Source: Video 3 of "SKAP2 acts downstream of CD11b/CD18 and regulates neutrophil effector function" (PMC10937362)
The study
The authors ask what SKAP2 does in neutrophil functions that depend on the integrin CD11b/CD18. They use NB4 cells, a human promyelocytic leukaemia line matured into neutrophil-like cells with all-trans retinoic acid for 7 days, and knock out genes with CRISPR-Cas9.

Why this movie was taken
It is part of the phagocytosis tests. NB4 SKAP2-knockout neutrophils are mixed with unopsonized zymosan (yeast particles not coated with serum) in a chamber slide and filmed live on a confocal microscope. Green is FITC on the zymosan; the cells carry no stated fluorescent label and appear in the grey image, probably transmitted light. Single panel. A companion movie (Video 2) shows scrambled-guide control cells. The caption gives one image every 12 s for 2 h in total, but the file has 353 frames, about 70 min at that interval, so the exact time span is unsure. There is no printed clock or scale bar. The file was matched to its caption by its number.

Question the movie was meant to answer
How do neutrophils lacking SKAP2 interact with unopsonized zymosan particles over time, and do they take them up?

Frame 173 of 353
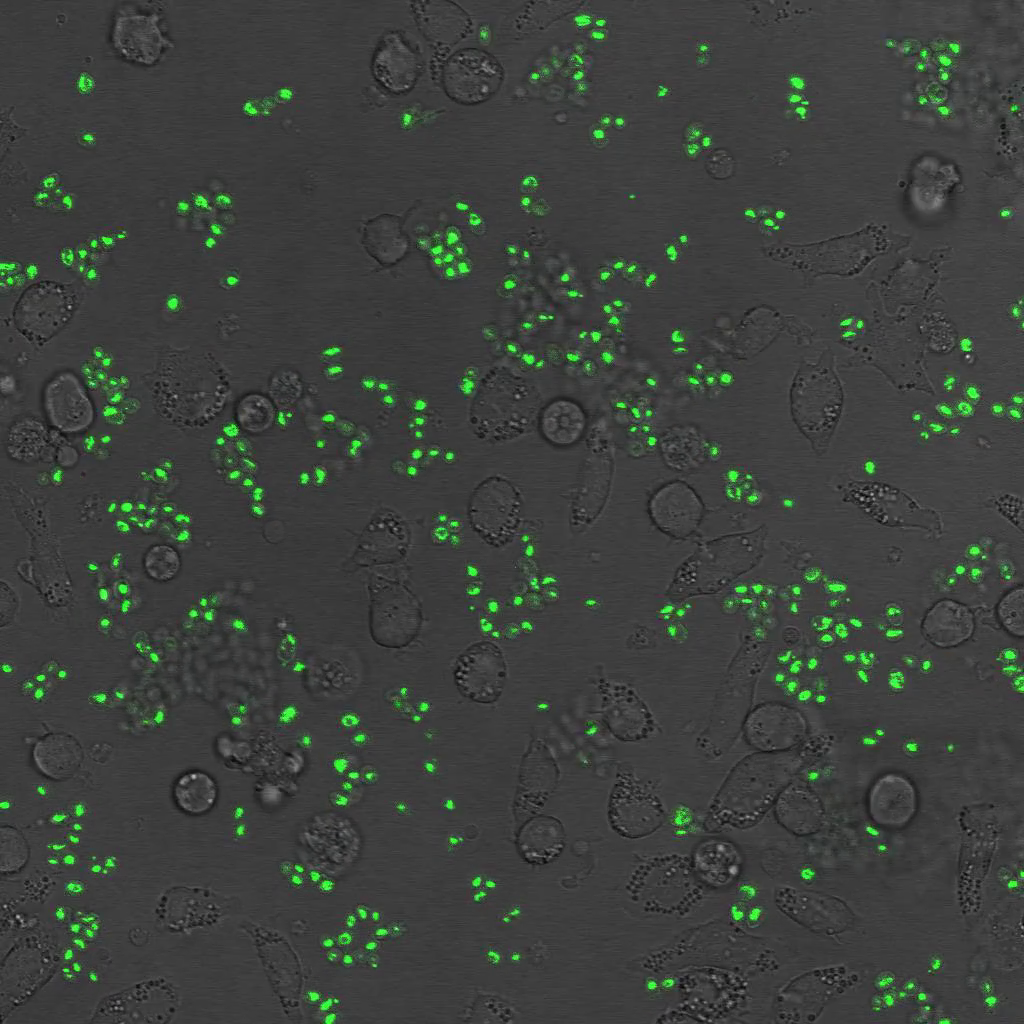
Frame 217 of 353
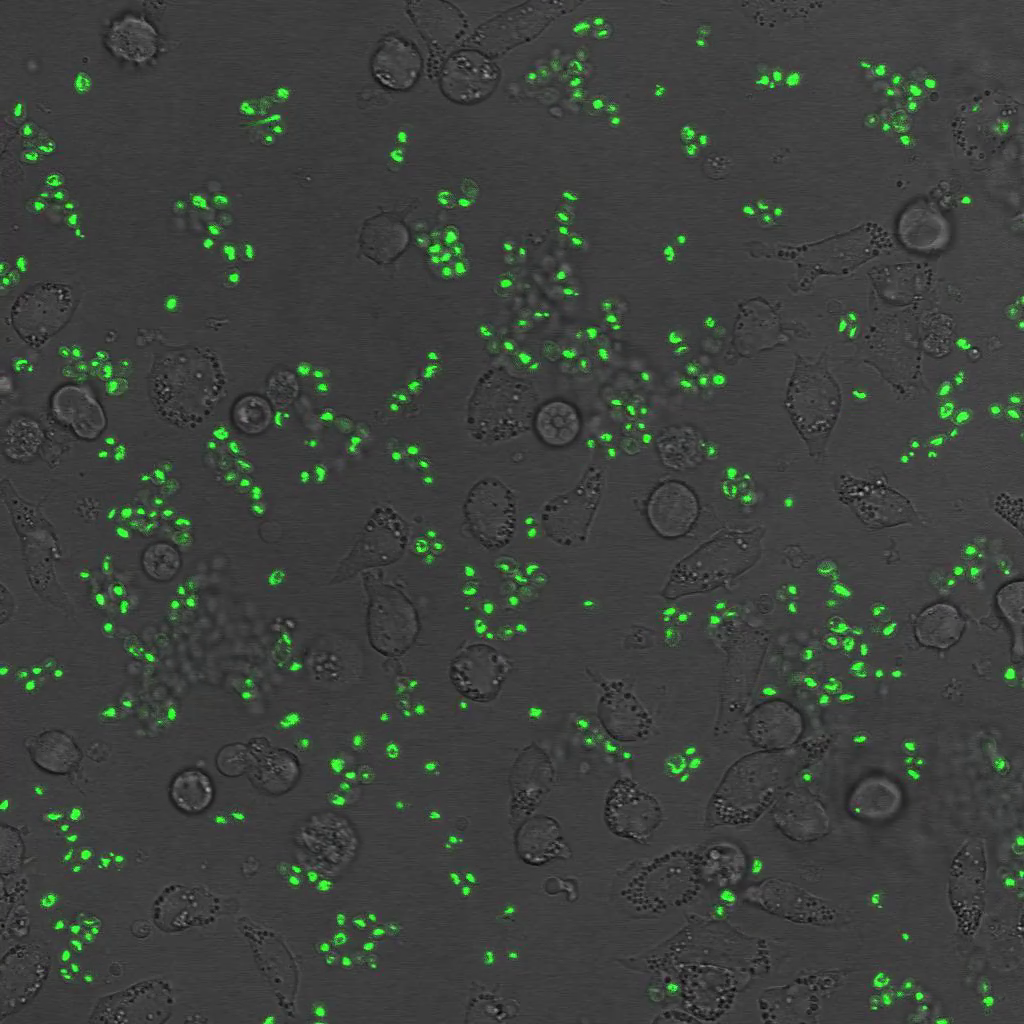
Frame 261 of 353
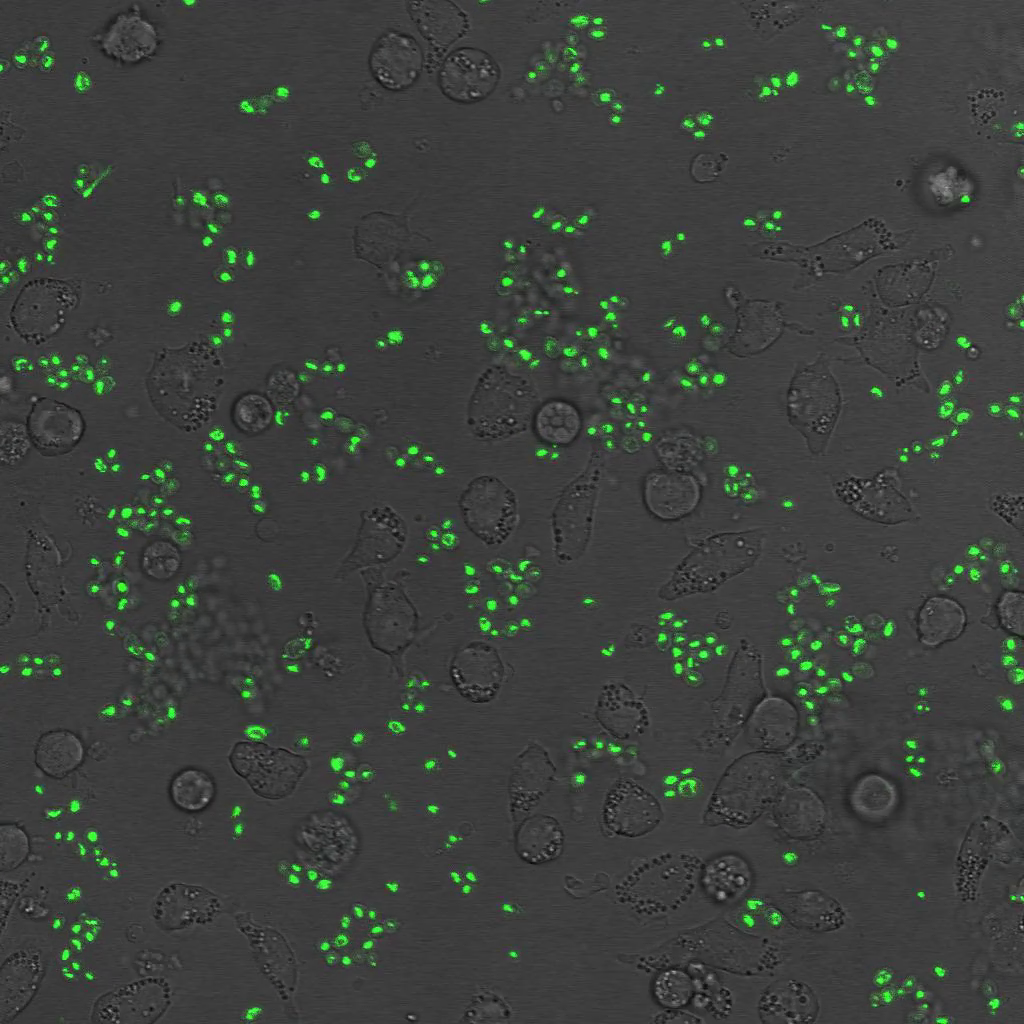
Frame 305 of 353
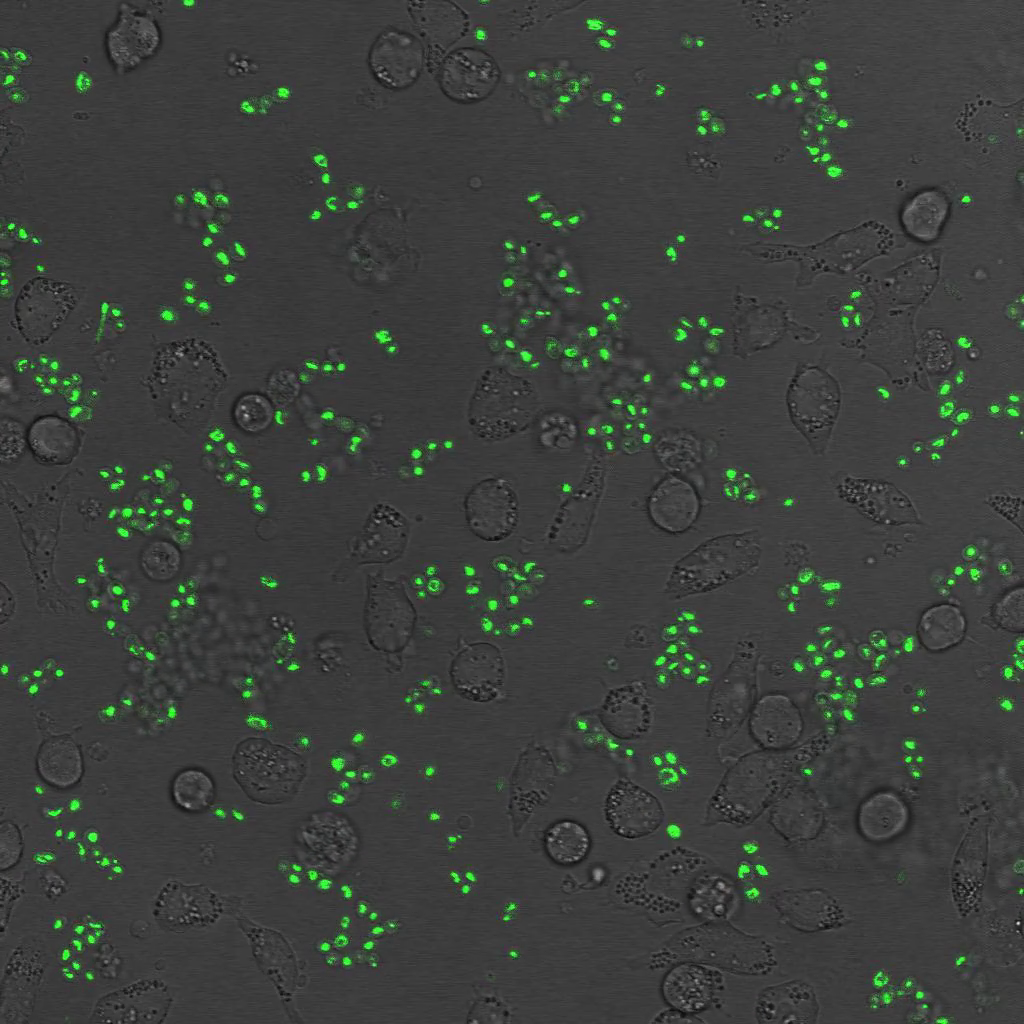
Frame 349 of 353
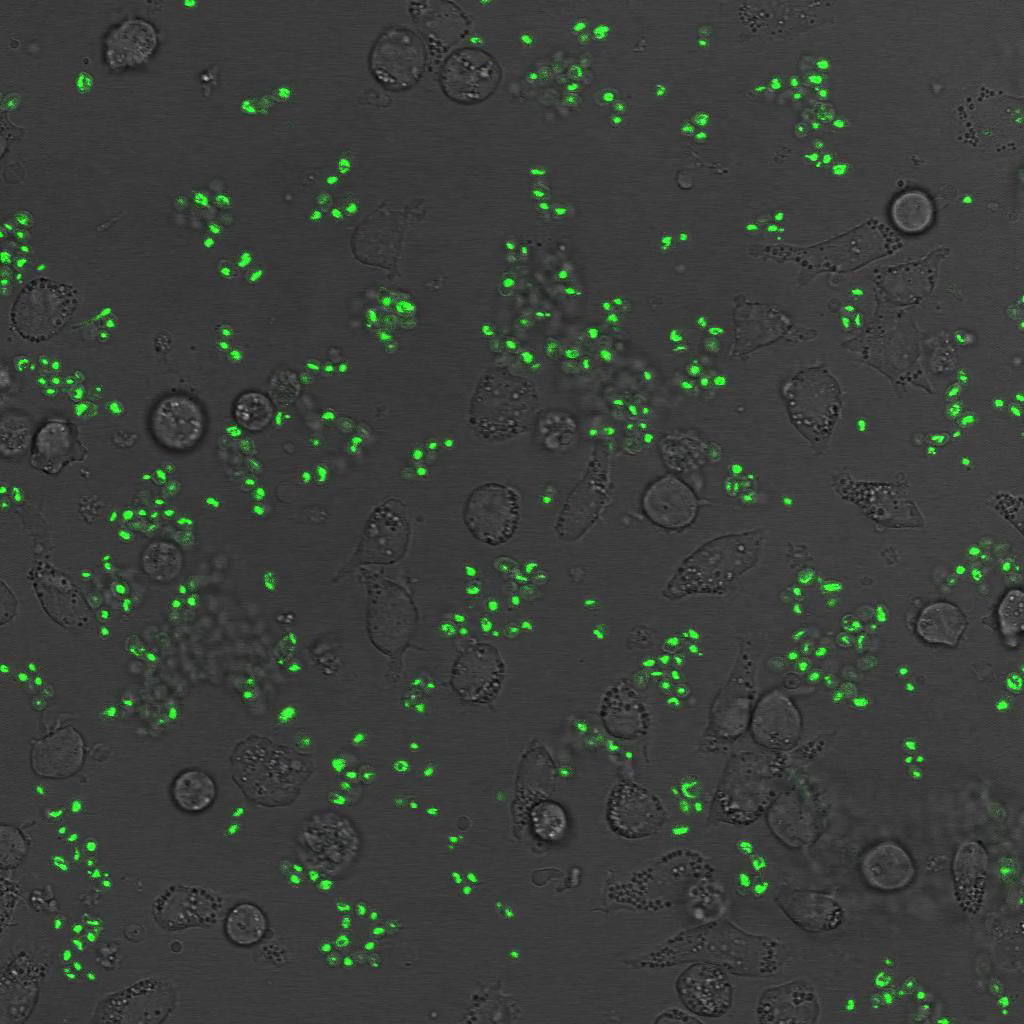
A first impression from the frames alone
The one probable ingested zymosan fades progressively while it moves with the cell's vesicles. Seen (close tracking recorded in my notes; the contact sheets are too coarse to confirm it): one particle keeps its place among this cell's dark vesicles through shape changes and falls to about one-sixth of its FITC, while free yeast stays bright. Established: acid quenches FITC, and the oxidase normally keeps human neutrophil phagosomes neutral or alkaline (PMC4401748). Inference: without SKAP2 the integrin-driven oxidase burst may fail, so a rare phagosome that does form could acidify. This would be a phagosome-maturation defect separate from poor uptake. Oxidant bleaching or a slow rise out of focus are the main rivals.

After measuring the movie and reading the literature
Swallowed yeast particle fades; a control also fades
One fluorescent yeast particle riding with a neutrophil that lacks SKAP2 loses about 85% of its green signal, but at least one of four particles followed inside normal control cells fades by a similar amount, so this fading is no evidence of a fault caused by losing SKAP2.

The question was whether a rare yeast particle, apparently taken up by a neutrophil lacking SKAP2, loses its FITC because its phagosome acidifies. That cause cannot be tested in these files: there is no second dye, z-stack or inhibitor. The one available test, fading inside control cells, came out against it.

Seen: one particle in one knockout cell lies among the dark vesicles of a flat cell and travels with them, with moderate measured co-motion (rho 0.44 and 0.25). Its FITC holds to about frame 155, falls to about a quarter by frames 209-228, then stays near 0.15 of its start. None of 44 stationary free particles fell below 0.3, so field bleaching and display drift do not explain it. A second bright object over the same cell did not fade over frames 216-248.

In the scrambled-guide movie I tracked four particles in three hand-picked cells. One, in a flat, vesicle-rich cell, fell to about a quarter over roughly 30 frames and stayed dim to frame 240, while none of nine stationary free particles there fell below 0.35 over the fade. Two more dimmed while their cell flattened, which is confounded. One stayed bright for 65 frames. Fading of this size therefore occurs with SKAP2 intact, but not for every particle.

The mechanism stays open, and the evidence is mixed. The knockout particle's grey ring weakened with its green, which quenching alone would not do, but its spot did not broaden. The control particle kept its grey contrast during the fade, which favours chemistry, but its spot broadened, which favours defocus. Compression leaks green into the grey image. The two events match in size, not in every detail, and one against four says nothing about frequency or rate.

Oxidant bleaching of FITC and acidification when the oxidase fails are both in print; the nearest opened paper is PMC5564471 (also 24, 34). What is left as new is a single example without a mechanism.

The source passages I retrieved do not discuss fading or phagosome pH. Fig 3, Supplementary Fig 3 and the video pages show no single-particle time course. The text says the knockout cannot internalise unopsonized zymosan, although its flow plot keeps about 20% positive cells. One probable uptake does not overturn that conclusion.

My conclusion: a confirmed observation with a probably ordinary explanation. A SKAP2-specific maturation defect is unlikely (about 4-5%) and unsupported. Dual-dye particles with z-stacks in both genotypes would settle it.

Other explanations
1. SKAP2 loss, failed burst, acidified phagosome (about 5%). For: reduced zymosan burst in the knockout (Fig 3A); DPI or CGD phagosomes are acidic. Against: similar fading of a control particle; weakened grey outline in the knockout particle, not predicted by quenching. Not excluded: n is 1 against 4. 
2. SKAP2-independent acidification (about 20%). For: local fall to a plateau in both genotypes; grey contrast kept during the control fade. Against: grey loss in the knockout particle; alkaline phagosomes in normal human neutrophils; not established here for NB4 cells. 
3. Oxidant or myeloperoxidase bleaching (about 20%). For: FITC is thought to be photobleached by MPO; kept grey in control. Against: grey loss in the knockout particle, and its reduced burst. 
4. Movement out of the optical section (about 35%). For: grey falls with green in the knockout; weak detrended covariation (rho 0.22, p=0.04); the control spot broadens. Against: vesicles stay sharp; the knockout spot does not broaden (7.4-8.3 px against a median of 10.8, 10-90% 7.7-12.9, for dim particles); control grey persists during the fade. 
5. Digestion or loss of the labelled body (about 15%). Fits joint loss of ring and FITC; untested. 
6. Global bleaching or display drift (under 2%): excluded by free particles in both movies. The rest (about 3%) is unassigned.

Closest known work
Nearest, opened: PMC5564471. FITC is the classical phagosomal pH dye with pKa 6.4 and is thought to be photobleached by MPO in neutrophils; DPI makes human neutrophil phagosomes acidic. Same: both accepted chemical routes to FITC loss. Differs: S-1 (SNARF-1) with Candida, no SKAP2. Left as new: only one weak example in an NB4 SKAP2 knockout, with no mechanism. 
PMC4401748 (opened): vacuolar pH rises to about 9 and falls to about 6.3 with DPI. Same oxidase-pH logic; no SKAP2 and no FITC-zymosan tracking. 
PMC6405516 (opened): alkalinisation lost with CGD or DPI. Same logic; different cells and dye. 
PMC7250567 and PMC7241846 (found, not opened): SKAP2 in the mouse neutrophil burst; no phagosome pH in the openings seen. 
PMC10937362 (source, opened by passage).

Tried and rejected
Global bleaching: rejected by free particles in both movies. A simple tracker lost the particle and was replaced by anchored path tracking. Grey-image and width tests of defocus against quenching gave opposite answers in the knockout and control particles, so neither decides the mechanism. The first co-motion test failed on a library argument and was redone by patch matching. Whole-cell green in control cells A and B falls, but particles also leave the disc or plane, so I no longer count it as fading. Searches for SKAP2- or CD18-dependent phagosome pH found no direct match in titles and openings.

